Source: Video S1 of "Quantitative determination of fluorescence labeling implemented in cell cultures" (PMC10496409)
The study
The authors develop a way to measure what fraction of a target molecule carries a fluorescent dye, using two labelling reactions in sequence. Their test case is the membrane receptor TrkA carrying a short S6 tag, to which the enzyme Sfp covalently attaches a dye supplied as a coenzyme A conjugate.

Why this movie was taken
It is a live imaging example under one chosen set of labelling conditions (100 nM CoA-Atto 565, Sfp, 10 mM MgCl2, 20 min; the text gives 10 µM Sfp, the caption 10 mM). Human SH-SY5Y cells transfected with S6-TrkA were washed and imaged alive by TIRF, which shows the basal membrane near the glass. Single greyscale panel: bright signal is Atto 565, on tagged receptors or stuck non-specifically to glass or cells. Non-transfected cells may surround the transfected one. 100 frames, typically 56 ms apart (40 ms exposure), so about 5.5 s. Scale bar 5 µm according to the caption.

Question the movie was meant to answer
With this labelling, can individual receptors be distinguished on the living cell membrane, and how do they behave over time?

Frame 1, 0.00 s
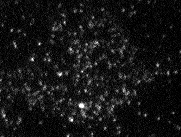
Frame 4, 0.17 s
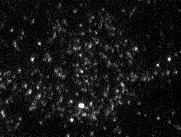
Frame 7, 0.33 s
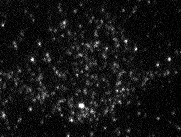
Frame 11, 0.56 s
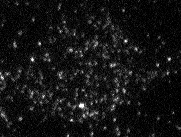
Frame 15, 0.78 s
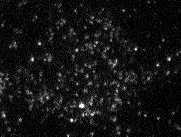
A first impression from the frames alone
Excess stationary spots inside the footprint suggest a sizeable cell-associated immobile population without added NGF. Seen: many spots keep their places for seconds inside the mobile crowd, including the one in the lower right of the dense area and the small sharp one above and left of the brightest spot. The earlier analysis found fixed spots 2.5-3 times denser inside the outline than outside. No NGF is mentioned. Known from other work: TrkA can pause and become immobile. Inference: part of the excess may be TrkA anchored before stimulation. Dye sticking preferentially to cell material, or false fixed spots from crowding, could also give it.

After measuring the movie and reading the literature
Fixed-spot excess shrinks when persistence is required
In this one cell the reported 2.5-3-fold excess of stationary spots falls to 26 spots inside against 19 outside in similar areas (about 1.1-fold per area) when spots must stay put for the whole 5.5 seconds, and whether any remaining excess is the receptor or stuck dye cannot be told from these movies.

No control with untransfected cells, without Sfp or with an unlabellable tag was filmed, so what the stationary spots are made of cannot be settled here. What can be settled is how many there are.

TrkA drifts in the membrane, whereas dye stuck to glass or cell does not move. The first reader saw stationary spots 2.5-3 times denser under the labelled cell and asked whether some were receptors anchored before NGF. Within the authors' outline, 26 spots inside and 19 outside keep their place in all five parts of the movie, with negligible drift and essentially no accidental matches. The size of the excess depends on the definition of fixed: 2.3-3.1x in averaged images at most thresholds, 1.6-1.8x for about a second, about 1.0-1.1x for the whole movie. Slow movers leave bright patches in averages; simulated crowds account for much, not all, of that excess.

Crowding also hides real fixed spots, costing about 28%. Corrected, the ratio is 1.55 with a range of 0.82-2.96. Against the ring next to the cell it is 0.99, against the emptier area farther out 3.11. A second cell gives 2.22 (1.21-4.11) overall but 1.10 against its upper surroundings. Long-lag covariance inside both cells exceeds every simulated crowd. A modest lasting excess is therefore possible, but it depends on which surroundings are the reference.

Turnover differs in both cells. Fixed spots that appear during the movie and hold for at least 1.7 s number 16 inside and 2 outside in the first cell, 17 and 3 in the second. One switches on near frame 29 and stays to the end. Crowds containing slow molecules (0.05 um2/s) reach similar rates, while 0.2 um2/s alone does not, yet even the slow crowds give fewer fixed sites in total than the cells. Slow or briefly pausing TrkA is the inference; no molecule was tracked from moving to stopped.

The paper filters out immobile spots 'adhered to glass or membrane' and plots stuck dye outside cells. The parts read do not compare inside with outside. A review describes about 20% slow and about 4% nearly immobile unstimulated TrkA in this cell line, and stuck dye is known to mimic immobile receptors. What remains is a weaker excess, in two cells, of an already described kind.

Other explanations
1. A lasting immobile TrkA population before NGF, about 1.5-2x over surroundings. For: corrected ratios 1.55 and 2.22; the excess covariance and excess 1.7 s sites above. Against: S1 not significant; S1 near ring 0.99 with covariance already 31; S3 1.10 against its upper surroundings. About 20%.
2. Dye sticking more to cell material than to bare glass, as the main cause of any lasting excess. For: outside density varies 3-fold and is higher beside the cell; the paper says outside regions include untransfected cells and adhesion to both glass and membrane. Against: nothing measured here; not separable without DIC or an untransfected control. About 20%.
3. Chance overlap of fast Brownian molecules alone. For: yields many averaged-image peaks. Against: 0 whole-movie fixed spots and 0-2 of 1.7 s spots, against 26 and 37. Rejected as sole cause.
4. Drift, bleaching or splicing artefact. Against: drift <=0.14 px, smooth fading from 21.1 to 16.8 grey levels, no identical consecutive frames. Rejected.

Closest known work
Nearest: PMC4307343 (opened; a review reporting ACP-tagged TrkA tracked by TIRF in SH-SY5Y): most unstimulated TrkA moves at about 0.5 um2/s, about 20% at least ten times slower, around 4% almost immobile; ligand increases immobilisation. Same: slow and nearly immobile TrkA without ligand in this cell line. Differs: ACP tag, low expression, full tracking. Left as new: only the inside-outside count in two S6-TrkA cells, with no new biology established.
PMC8708879 (opened): cites mobile and immobile phases of TrkA, with signalling proteins recruited in the immobile phase. Differs: neurons, no inside-outside comparison in the passages read.
PMC3774629 (opened): non-specifically bound dyes, Atto 565 among those tested, are immobile and skew mobility, and cannot simply be ignored because real molecules can also be immobile. Same ambiguity; EGFR affibody.
PMC7426934 (opened): Sfp-labelled S6-TrkA in SH-SY5Y; adsorbed dots are always visible around labelled cells. Same system; no fixed-fraction measurement in the passages read.
PMC5586345 (opened): resting MET has immobile, confined and free classes. Different receptor.

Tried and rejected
The first simulated crowd was too bright (lag-0 covariance 284-312 vs 140 in the data) and was replaced by crowds added to real outside pixels, matched in mean intensity. The binomial tests in a check put the correction on the wrong area and their p-values are void; a check holds the correct ones. Two-colour static co-location in Video S3 was inconclusive: inside and outside peaks (0.15, 0.17) lie at different offsets with broad shapes, so the channels could not be aligned reliably. Simple gained/lost classes were also produced by crowds, so a stricter arrival test was used.

